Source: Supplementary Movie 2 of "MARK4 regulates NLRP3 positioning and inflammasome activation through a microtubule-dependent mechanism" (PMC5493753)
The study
The authors study NLRP3, a protein that senses danger signals and forms the inflammasome in macrophages, and ask whether the kinase MARK4, known for regulating microtubules, has any part in where NLRP3 is found in the cell and in its activation.

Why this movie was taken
To follow NLRP3 in living cells with normal or reduced MARK4. The cells are human THP-1 cells differentiated into macrophages with PMA, stably expressing Cherry-tagged NLRP3 (the fluorescence shown here in grey) and an shRNA. They were stimulated with nigericin (3 µM), which activates the NLRP3 inflammasome. Two panels, labelled in the frames: left, control (scrambled) shRNA; right, MARK4 shRNA (knock-down). No other structure is labelled. The video covers 291 s; how long after nigericin addition it starts is not stated, and no clock is printed. Each panel is 25.5 µm wide; there is no scale bar.

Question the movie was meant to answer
How do fluorescent NLRP3 particles behave over time in stimulated cells, and is their behaviour the same or different when MARK4 is knocked down?

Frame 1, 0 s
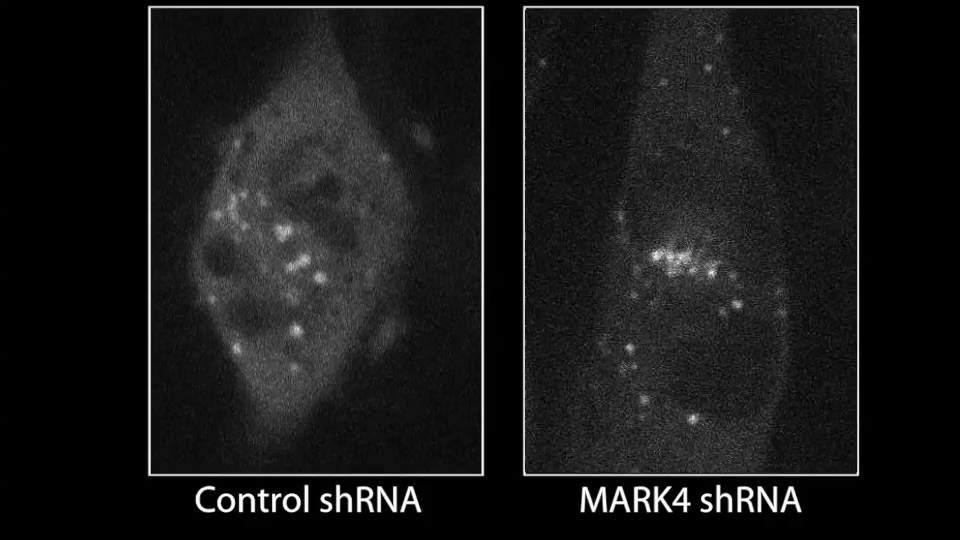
NLRP3 in these macrophages is a cytosolic sensor that is known to respond to the potassium efflux caused by nigericin, a K⁺/H⁺ ionophore. Once activated, it nucleates the adaptor ASC and recruits caspase-1, which matures IL-1β and triggers pyroptosis. Other work places NLRP3 on organelle membranes and, later, at a single site near the microtubule-organising centre. MARK4 phosphorylates microtubule-associated proteins and loosens them from the lattice, so it could affect how motors carry cargo. The experiment asks whether NLRP3 particles travel differently when MARK4 is depleted.

In both cells NLRP3 is already split between a diffuse pool and discrete particles up to about a micrometre across, but neither cell has gathered it into one dominant speck. The control cell keeps a strong cytosolic haze, which outlines dark compartments, probably vacuoles and perhaps the nucleus, and its particles are spread through the central cytoplasm and along one side. In the knock-down cell the haze is weaker, and many particles crowd beside a large dark oval, probably the nucleus, with others scattered out to the periphery. Clustering therefore occurs despite reduced MARK4. The difference in haze may only reflect expression or focal plane, and one frame cannot show whether particles are moving or anchored.

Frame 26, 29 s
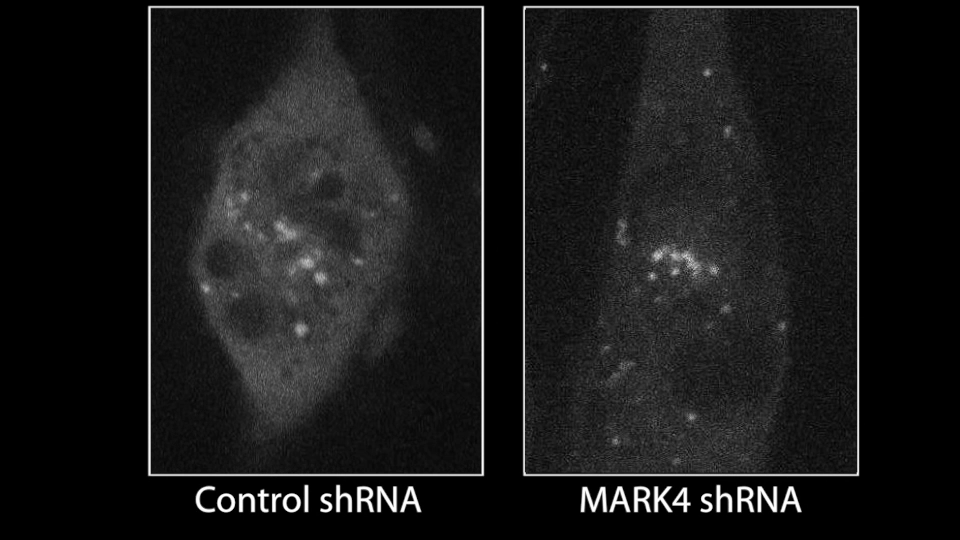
NLRP3 particles in both cells are mobile within a largely stable arrangement, and neither cell has started drawing them into a single speck. In the control cell the large central particles shift by less than about a micrometre, which fits tethering or crowding. Smaller ones move around them: a spot on the margin, below the vacuole-like compartments, creeps almost 2 µm along the edge by 27 s and is then lost, probably one particle throughout. At roughly 0.07 µm/s it is slower than usual for motor cargo, so a stalling motor or flow of the cell cortex could both carry it. Others become visible on the opposite side.

In the knock-down cell the cluster beside the nucleus reshuffles but stays in place. The more mobile particles lie outside it: one flanking the nucleus moves roughly a micrometre within 6 s and then fades, and others along that side become short streaks. Those streaks could be particles moving during the scan, neighbours lining up, or an elongated organelle. Reduced MARK4 therefore does not freeze NLRP3. Whether this is motor transport, passive jostling or drift out of focus is unclear, since at these intervals a fast particle cannot be followed reliably.

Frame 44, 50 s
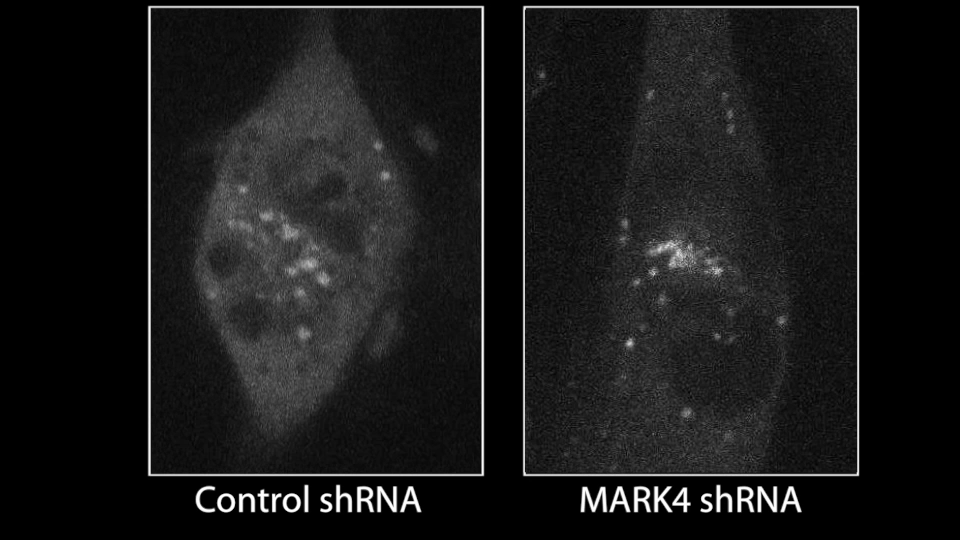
NLRP3 particles in both cells keep a stable central population and a more changeable outer one, and neither cell condenses its NLRP3 into a single speck. In the control cell most central particles shift by well under a micrometre, but one end of the group draws out about 1.4 µm between 35 and 50 s, as if a particle were leaving it. Two particles settle along the opposite margin from about 36 s, one of them sliding a little along it, though their origin is unclear.

In the knock-down cell, outer NLRP3 shows probable directed movement. A particle seems to run about 6 µm through the narrow extension toward the cell body between 44 and 50 s. Near 1 µm/s, that pace fits a motor on a microtubule, perhaps dynein, but its identity is inferred from only three images. Another follows the nuclear border farthest from the cluster for about 2 µm between 35 and 44 s, then holds. By 50 s three particles line up in the extension, perhaps on a shared track. The streak flanking the nucleus breaks into separate spots, which favours neighbours lining up over one rigid organelle. The perinuclear cluster looks denser, but its outline fluctuates too much to show recruitment.

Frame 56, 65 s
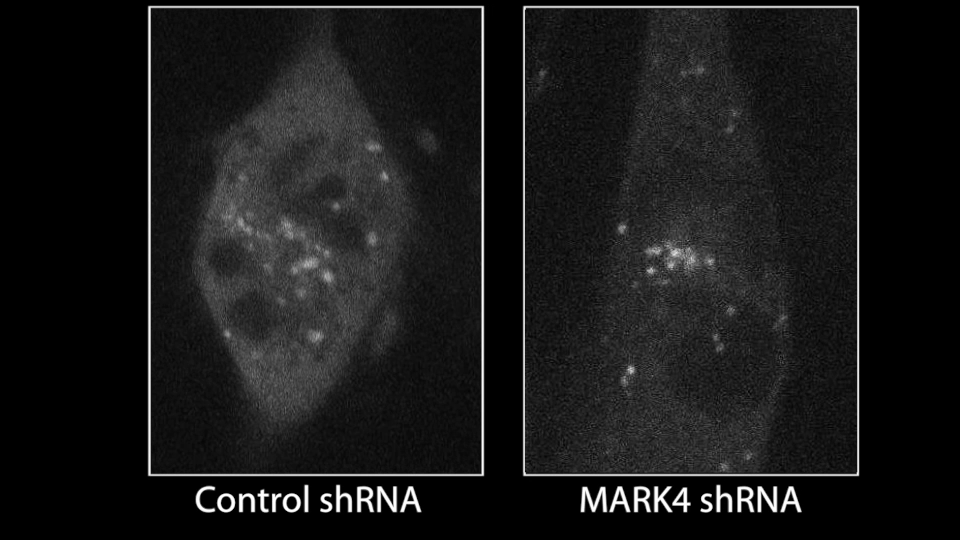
The knock-down macrophage now gives the clearest evidence so far that its outer NLRP3 particles can be transported. A particle flanking the nucleus sits still until about 57 s, then travels nearly 2 µm in one direction by 65 s, away from the perinuclear cluster, stopping beside a dimmer one. A pause followed by a steady run at roughly 0.25 µm/s is hard to get from random jostling and suggests a motor on a cytoskeletal track, probably a microtubule. Another spot, first seen near the far edge of the nucleus at 60 s, seems to move outward faster. MARK4 depletion therefore leaves some movement possible, here outward.

The perinuclear cluster resolves into separate spots again, so its earlier denser look was not progressive compaction, and the particles aligned in the extension barely advance.

In the control cell, the lowest central particle is steady, then shifts nearly 1 µm between 62 and 65 s, while most central ones stay put. Neither cell forms a single speck.

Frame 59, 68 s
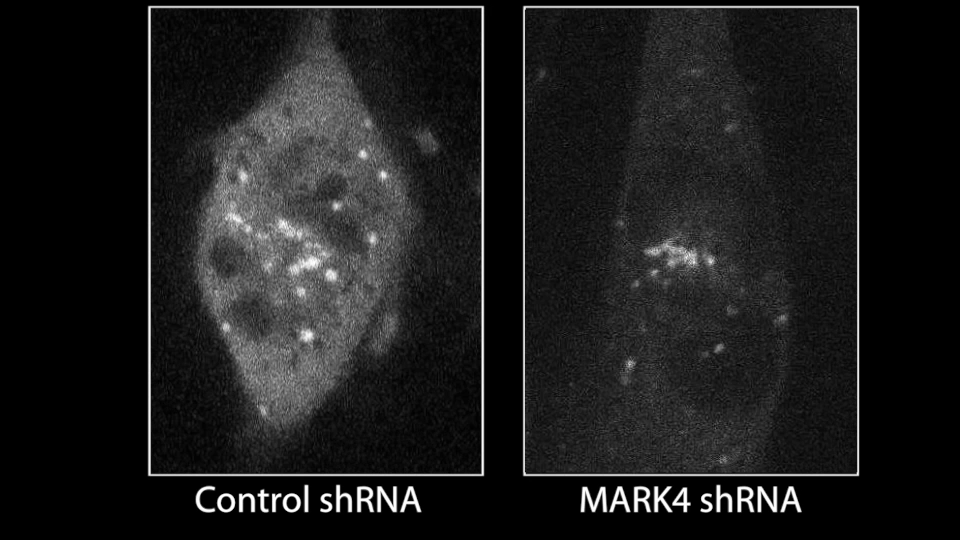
NLRP3 particles keep their two-tier behaviour in both cells: a central population that holds position and a few outer particles that shift. The control cell's particles and cytosolic haze brighten together within 3 s while the area outside the cell darkens. That is a change in display contrast, not NLRP3 recruitment, which should drain the haze.

Beneath that, most central control particles stay put. The lowest one moves about 0.7 µm back toward where it sat before its jump, so that jump was a brief excursion, which fits jostling on a tether better than a motor-driven run. One near the opposite margin appears to move almost 1 µm inward, though its identity across one interval is uncertain.

In the knock-down cell, the outer particle that made the run has stopped beside its dimmer neighbour, backing up about half a micrometre, so its movement was a bout rather than continuous transport. A pair over the nuclear region rearranges by up to about a micrometre. The perinuclear cluster blurs into a continuous arc, as it has before, and dimming elsewhere may reflect focus. Neither cell forms a speck.

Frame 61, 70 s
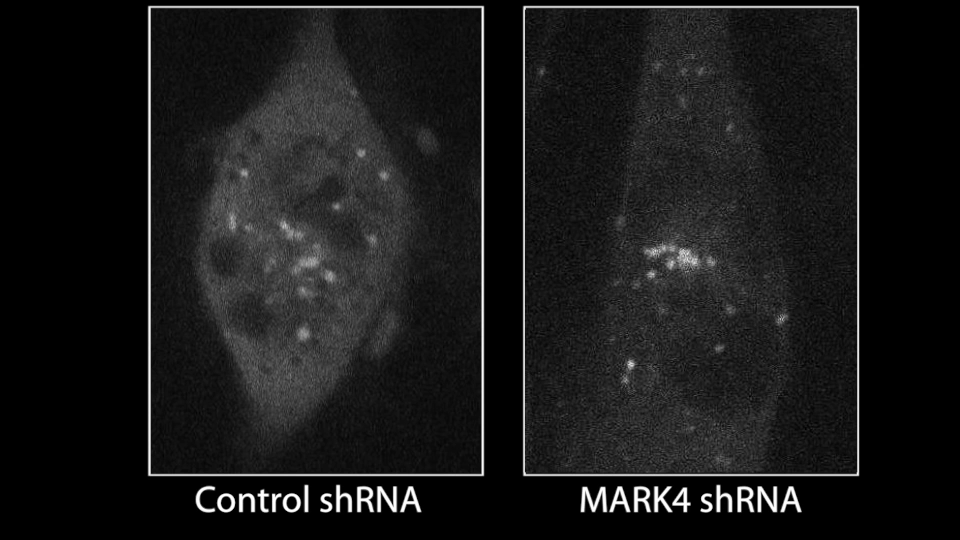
NLRP3 keeps its two-tier arrangement in both cells, with no net gathering towards a speck. In the control cell, particles, haze and surroundings return together to their earlier brightness, as expected for a display change rather than NLRP3 moving between pools.

Most control central particles hold position, and the lowest one is back where it sat before its excursion, which supports a tether. Peripheral particles are more changeable: the slanted row beside a dark, vacuole-like compartment becomes an upright streak plus a separate spot, while the lower-edge particle disappears although equally bright neighbours remain. It probably left the focal plane or moved too far to match.

In the knock-down cell, the perinuclear cluster resolves into separate spots again and several particles reappear in the extension, so the 68 s arc and dimming probably reflected blur or focus rather than coalescence or loss. The pair flanking the nucleus stays put, extending the pause after the run.

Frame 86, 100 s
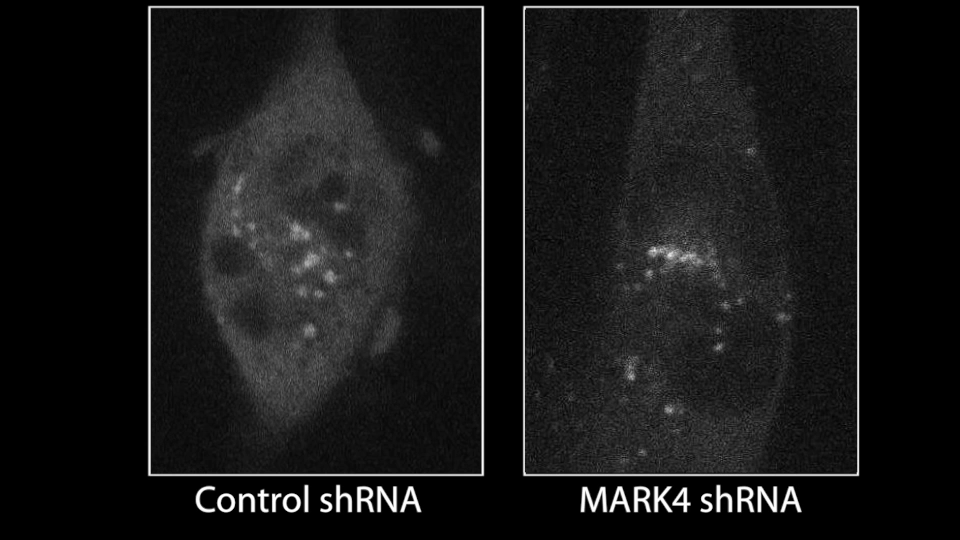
NLRP3 particles in both cells keep switching between long holds and short moves, and neither cell gathers them into one speck.

In the control macrophage, the central group persists with only small shifts while its outer population thins: the two particles along one margin fade by about 82 s. Across the cell, one particle holds its place from about 80 to 97 s, then a streak lies roughly a micrometre further along the margin, probably the same particle setting off. Another becomes bright on that edge at about 85 s, holds almost still until 93 s and fades, so loss from the focal plane could also explain the thinning.

In the knock-down cell, the perinuclear cluster stays anchored, and the pair that ended the 65 s run remains parked for another 30 s. Two spots beside the nucleus and two over it hold from 80 s onward, suggesting tethering. A particle at the lower nuclear edge seems to shift about 2 µm between 84 and 95 s, but a second spot there at 90 s makes its identity uncertain. Reduced MARK4 still permits movement, but shows no sustained convergence.

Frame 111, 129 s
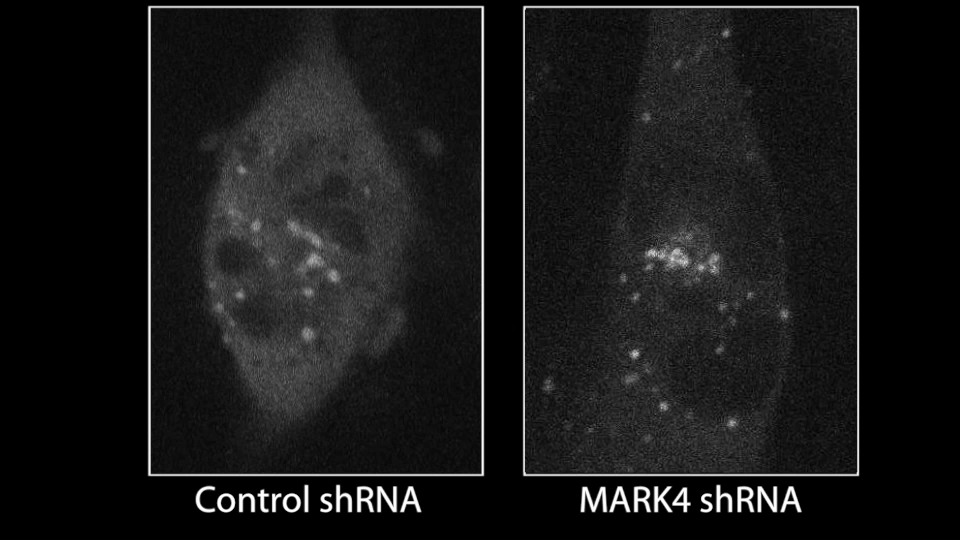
NLRP3 in both macrophages keeps redistributing locally around anchored central pools, still without forming one dominant speck. In the knock-down cell the perinuclear cluster loosens from a thin row into a deeper, beaded band from about 115 s. This is the opposite of compaction, though a slight focus shift could add to it.

Outside the cluster, neighbouring particles behave independently. One pair beside the nucleus separates from roughly 1 to 2 µm, most of it by 105 s, while two spots at the cell edge draw together and become one by 129 s, through docking, overlap or loss of one from focus. A particle below the nucleus shifts about 0.7 µm toward it between 123 and 126 s and then holds, too short a move to tell a motor from jostling, while several over the nucleus stay parked, probably tethered.

In the control cell most central particles hold, but the upper ones line up as a streak over 2 µm long, perhaps on a shared track or organelle edge. Particles reappear along the margin by the vacuole-like compartments, so the earlier thinning was not a general loss of outer particles.

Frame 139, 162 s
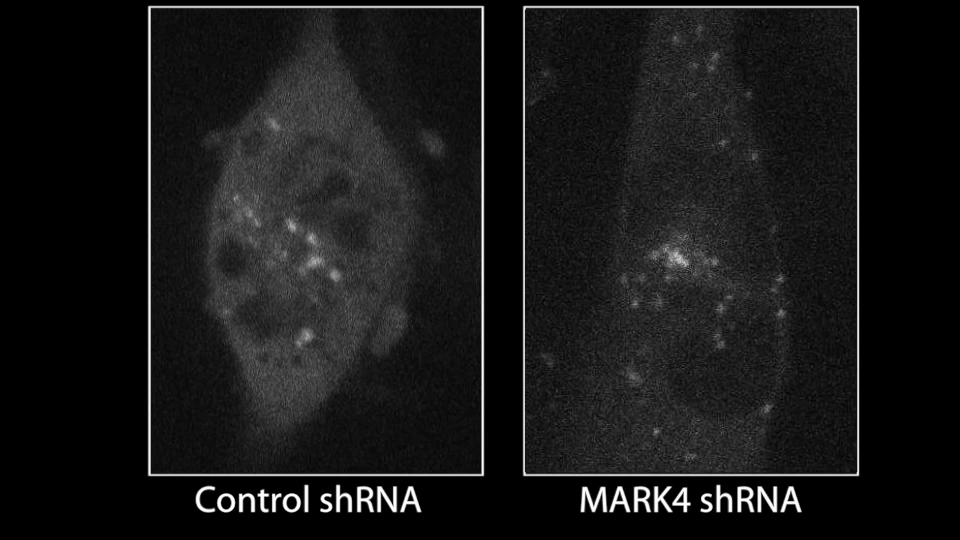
In the MARK4-depleted macrophage the perinuclear NLRP3 cluster loses its edges rather than compacting. From about 140 s a string of spots extends from one end of the band toward particles beside the nucleus. By 162 s it is separate spots, and the band has shrunk to a brighter centre with dim flanks. Particles may be leaving along a shared track, probably a microtubule, but no single one can be followed out, and focus may contribute.

A particle at the lower nuclear edge goes about 2.4 µm along it between 129 and 138 s, mostly in one step after 134 s near 0.5 µm/s, then is lost; this again suggests a motor. The upper spot of the pair beside the nucleus moves over 1 µm away from its partner by 134 s and fades by 138 s, so it left rather than docked there.

In the control cell a bright margin particle also makes a directed move. It holds until about 138 s, slides about 2.7 µm past a vacuole-like compartment by 144 s, near 0.5 µm/s, and is gone by 146 s. The central streak resolves into separate spots, favouring aligned neighbours, and most central particles hold. Neither cell forms a speck.

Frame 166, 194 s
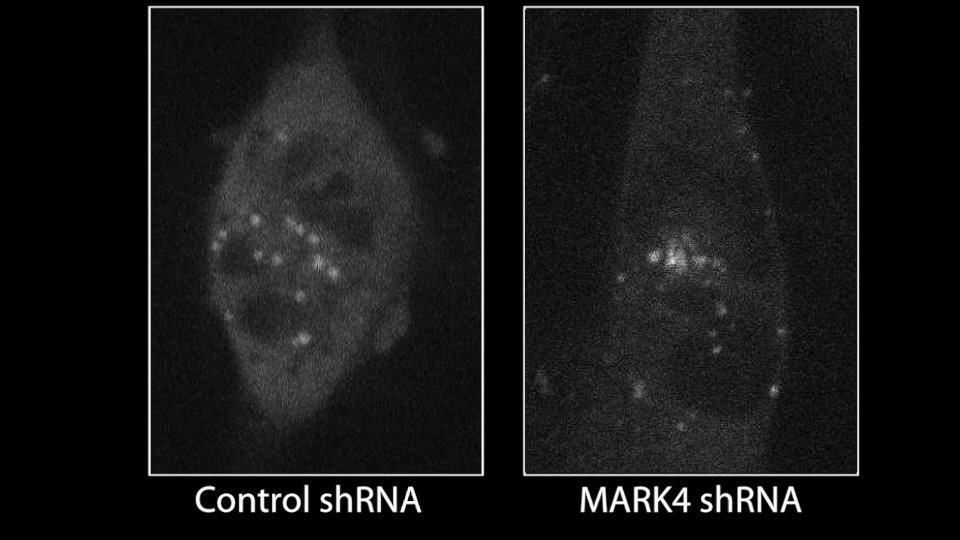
NLRP3 in the knock-down macrophage is held near the nucleus rather than steadily dispersing. Spots along the cluster's flank fade while a bright one takes its place beside the core from about 172 s, and by 194 s the band is again a row of distinct particles. The loosening at 162 s was therefore a fluctuation, not progressive loss.

Along this cell's edge, one particle advances over 1 µm by about 172 s, then parks. Another appears to run roughly 4 µm along the nuclear border between 172 and 183 s, then backs up over 1 µm. If it is one particle, this fits opposing motors, probably kinesin and dynein, and MARK4 depletion has not abolished transport. Particles leave the far extension or its focal plane.

In the control cell the central row hardly moves, and a particle seen below it from 172 s also stays put. Late on, several gather around a vacuole-like compartment, perhaps channelled through the cytoplasm beside it. Neither cell forms a speck.

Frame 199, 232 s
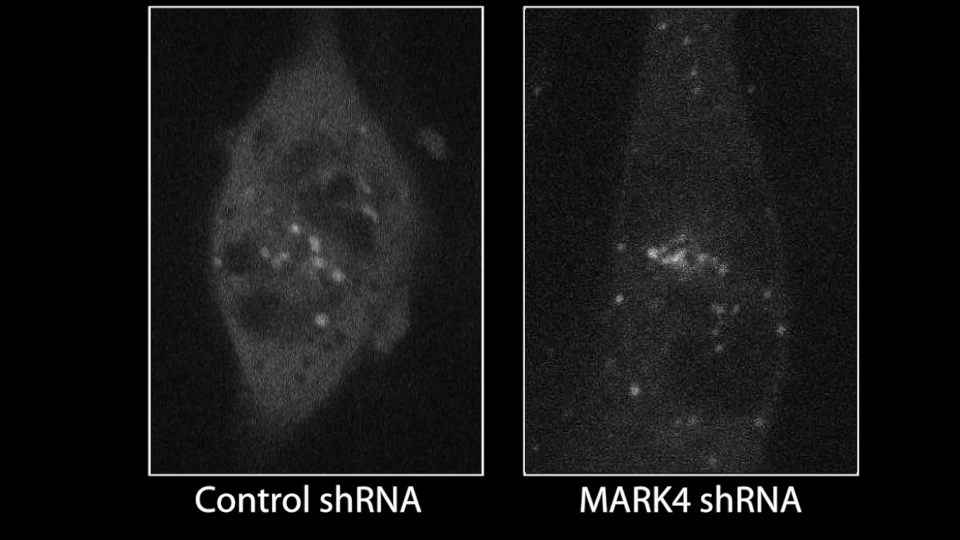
In the control macrophage, some NLRP3 particles now move toward the anchored central row. The one just beyond its end, which had been holding still, drifts from about 200 s and covers 2.5 µm by 216 s, the last micrometre in under 3 s, then seems to merge with the row. The brightest particle, farther out, creeps less than 1 µm over 28 s, then moves about 1.1 µm the same way between 222 and 228 s. These slow-then-faster steps suggest release from a tether followed by a short motor-driven run. Most of the row holds. Margin particles thin while short streaks appear beside a dark compartment on the opposite side.

In the knock-down cell, two particles diverge along the cell edge from near the flank of the perinuclear cluster. One leaves at about 220 s and covers 2.8 µm away from it by 231 s, while a dimmer one goes about 2 µm the other way, toward the extension. Both keep near 0.25 µm/s, which suggests opposing motors or microtubules of mixed polarity. The cluster and the spots over the nucleus stay anchored, and particles repopulate the extension. MARK4 depletion thus leaves movement possible, with no net gathering. Neither cell forms a speck.

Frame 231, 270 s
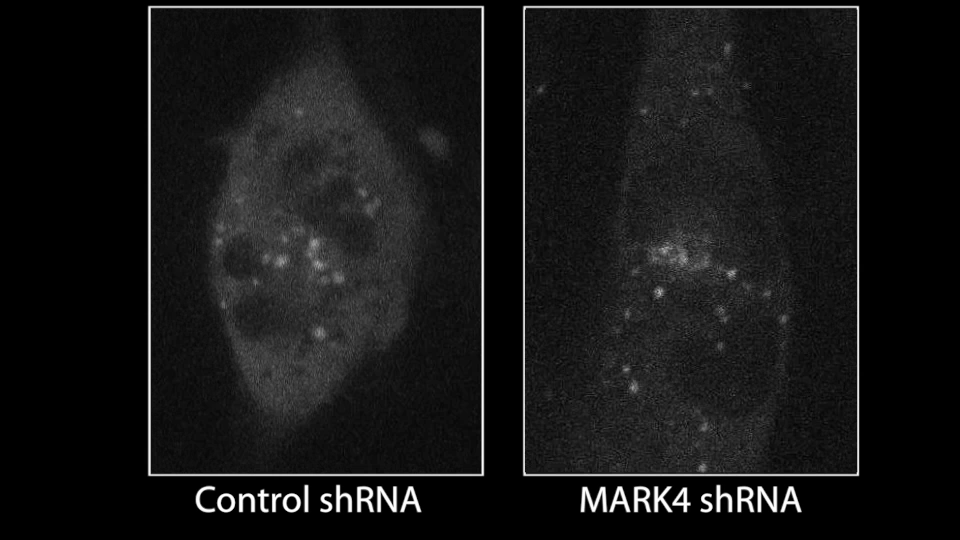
NLRP3 in the knock-down macrophage again combines anchored particles with directed runs. The particle that left the flank of the perinuclear cluster continues along the cell edge for another 3 µm by 240 s, making about 5.5 µm in 20 s, and pauses until about 255 s. It then advances 2.7 µm more by 263 s and stops beside a parked particle. Its pace, near 0.3 µm/s, is like the 65 s run, and alternating runs and pauses suggest a motor on a microtubule, though neither is labelled. Its partner, going the other way, moves almost 2 µm more by 237 s and then holds. Others line up near the outgoing particle, perhaps sharing its track, but the row breaks up by 264 s. A spot by the nucleus moves about 1 µm toward the cluster from 257 s. Several particles at the nuclear border hardly move, and the cluster becomes a looser, ring-like group without compacting.

In the control cell, the brightest particle slowly retreats about 1 µm from the central row, so its earlier approach was not capture. The row holds while margin particles reappear. Neither cell forms a speck.

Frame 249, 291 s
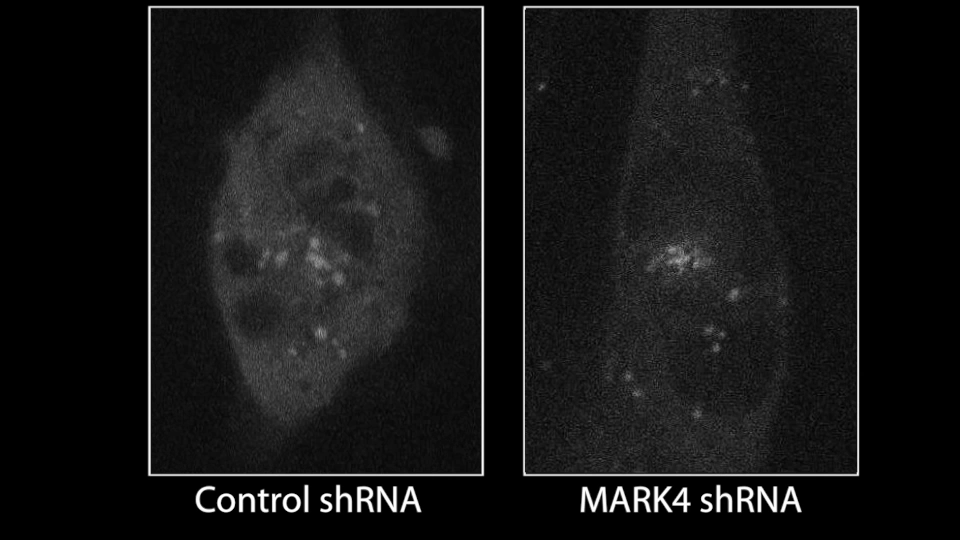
NLRP3 in both macrophages ends the movie still divided between anchored particles and mobile ones, with no dominant speck. In the knock-down cell, a particle on the cluster's flank slides about 1.6 µm away from it between 273 and 284 s, then parks. Two spots over the nucleus drift about 1.5 µm between 275 and 290 s and end beside a third, perhaps docking at a shared site. The perinuclear cluster tightens and loses flanking spots, but similar changes reversed earlier. The particles on the opposite nuclear flank barely move.

In the control cell, a small particle seems to run about 5 µm around a vacuole-like compartment along the margin by 281 s, near 0.45 µm/s, although it is not resolved at 272 s. A spot near the upper margin may run about 2 µm outward from 287 s. The central row and the brightest particle hold, while small spots appear around that particle.

Across the movie, MARK4 depletion abolishes neither clustering nor transport, and both cells show probable motor-driven runs of several micrometres. The knock-down cell gave the longest one that could be followed and more scattered particles, which could mean weaker retention near the centre. Its dimmer haze also makes particles easier to follow, so one cell per condition cannot settle this.

